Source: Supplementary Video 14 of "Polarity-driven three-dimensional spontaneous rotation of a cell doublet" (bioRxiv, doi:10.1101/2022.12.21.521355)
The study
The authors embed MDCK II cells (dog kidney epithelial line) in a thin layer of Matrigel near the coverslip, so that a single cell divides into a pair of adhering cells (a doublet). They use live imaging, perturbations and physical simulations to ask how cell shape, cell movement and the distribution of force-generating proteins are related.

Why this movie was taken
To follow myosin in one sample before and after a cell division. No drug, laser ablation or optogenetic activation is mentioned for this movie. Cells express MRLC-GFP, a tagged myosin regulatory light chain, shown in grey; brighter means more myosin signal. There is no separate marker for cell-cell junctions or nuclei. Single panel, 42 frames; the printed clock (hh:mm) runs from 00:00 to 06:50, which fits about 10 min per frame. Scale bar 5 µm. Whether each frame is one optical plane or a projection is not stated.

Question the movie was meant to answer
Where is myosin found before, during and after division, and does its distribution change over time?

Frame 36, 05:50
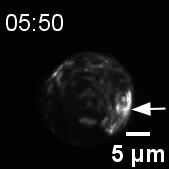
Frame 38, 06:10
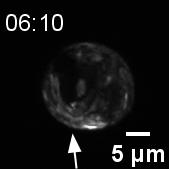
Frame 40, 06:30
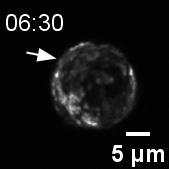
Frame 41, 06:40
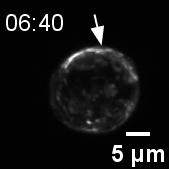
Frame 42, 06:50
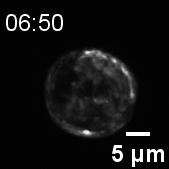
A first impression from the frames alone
Rotation speeds up as the cap spreads and dims. Seen: the cap takes about 130 min (03:40 to 05:50) to return to roughly the same angular position, about 28° per 10 min. It then covers about 270° in 50 min, roughly twice as fast. The interior patch also speeds up, so remodelling of the cap cannot explain all of it. During the fast lap the cap is not more compact or brighter: at 06:00-06:40 it is a long crescent, parallel fibres, a mesh and then a thin arc, with a recurring opposing focus. Inference: speed may depend on the angular extent of myosin, its balance between daughters, or maturation of the contact, rather than on how dense one cluster is. A slowdown at 06:50 as the cap beads up would fit, but it is one interval. A changing tilt of the rotation axis could also alter apparent speed.

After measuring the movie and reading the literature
Cell pair may turn faster; cause unclear
In one movie of a rotating pair of kidney cells, the myosin patch spreads and dims while the image seems to turn about 1.4 times faster for half an hour; the reported doubling depends on one unclear step, and nothing shows that the spreading causes the speed.

What is missing comes first. The claim needs the true 3D speed from nuclei or the cell contact, and neither is in this movie; it needs repetition, and that test came out mostly against it. Everything below concerns one doublet and one episode.

After division at 02:00 a single myosin cap circles clockwise. Its spreading is real: between frames 25-36 and 37-42 the rim peak falls from 111 to 84 and the angular variation from 0.89 to 0.56, while mean rim signal does not fall, so myosin is redistributed.

The speed-up is smaller and less certain than reported. Lap 1 averages about 28° per 10 min, with single intervals of 11-61°. The three secure intervals of lap 2 average 38-39°, a ratio of 1.4, with permutation p = 0.14. The doubling comes from one 115° step between images that hardly match, where a mesh is replaced by an arc. Without it the lap averages 33°. The lower sector was crossed in three frames in both laps. In favour of a real change, three of three landmarks speed up at frames 36-39, and rim correlation over all six intervals gives p = 0.012, or 0.037 without the large step. The interior patch also crosses the disc centre, so tilt or internal movement contributes (inference).

Is such a change ordinary? Individual doublets in Fig. 1g reach these speeds, but sustained rises do not look routine: none of 44 windows in the Fig. 1f doublet reaches 1.4 times its preceding speed, and one of four doublets in Video 7 does; the other three slow down. I therefore lower my confidence to about 55% that marker turnover and changing projection, over modest speed variation, explain the doubling.

Does spreading drive speed? Not shown. Peak and variation correlate negatively with speed across the movie, but width does not, and within lap 1 all correlations vanish. Speed starts rising while the cap is most compact. In Video 7 no doublet of four turns faster with wider myosin; one of four does with lower variation. Fig. 4h shows the opposite trend (r = 0.37), though a 2D profile mixing two daughters is not the same quantity.

The only figure of this movie, Ext. Fig. 8, stops before lap 2. Figs 1, 3, 4 and Ext. Figs 2, 3, 5, 6 do not plot speed against cap spread. Conclusion: spreading confirmed, modest speed-up likely in the image, doubling and causal reading not supported.

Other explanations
1) A real sustained acceleration of the doublet, cause unspecified (about 30%). For: three landmarks agree. Against: p = 0.14 for the secure intervals, same-sector equality. Not testable without nuclei, junctions or the z-stack.
2) Myosin spread or balance between daughters drives the speed (about 6%, part of rival 1). Tests came out mostly against. Over frames 24-42 rim speed correlates with peak (rho -0.51) and CV (-0.49), but not width (0.26, p = 0.29), and within lap 1 all vanish (-0.09, 0.09, 0.08). SV7 speed against width: -0.22, -0.78, 0.05, 0.09; against CV: 0.49, 0.73, -0.12, -0.62: B is faster when compact, D when less uneven is slower-peaked, no common sign. Fig. 4h is opposite (r = 0.37, faster with larger myosin variation).
3) Post-division ramp or contact maturation (about 10%). Against: lap 1 is at 100-230 min after division, when the paper's mean is already near plateau; lap 2 is at 230-280 min, where the mean is flat.
4) Fixed tilt alone (about 5%). For: same-sector equality. Against: the opposite sector should be fast too, and was slow in lap 1.
Shares overlap; axis drift can add to any of them.

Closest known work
Source preprint 10.1101/2022.12.21.521355 (opened): nearest. Same system; reports fluctuating 3D speed, axis drift and a positive speed-myosin variation correlation. Left as new: only the unproven opposite trend within one doublet. PMC9943890 (opened, passages): rotating flat T84 colonies, angular speed falls with colony size; no myosin spread in the passages returned. PMC11609601 (opened): MDCK two-cell stage polarity; word search found no text on rotation, and myosin only in a reference. Searches in checks found nothing nearer, within open PMC titles and abstracts.

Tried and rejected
My first claim that this is an ordinary fluctuation was too strong and is narrowed: a check shows sustained 1.4x rises are uncommon in the doublets I could count. First circle fits were distorted by arrows and the dark side and redone; frames 35-36 remain slightly offset, and arrows touch the rim in some frames. Inner-disc correlation too weak to use. SV2 polar correlation kept only slowly changing frames, so it was discarded. SV7 interface angles are 2D too, cover 2 h each at unknown time after division, and give only 12 intervals per doublet. Fig. 1f values were read by eye.

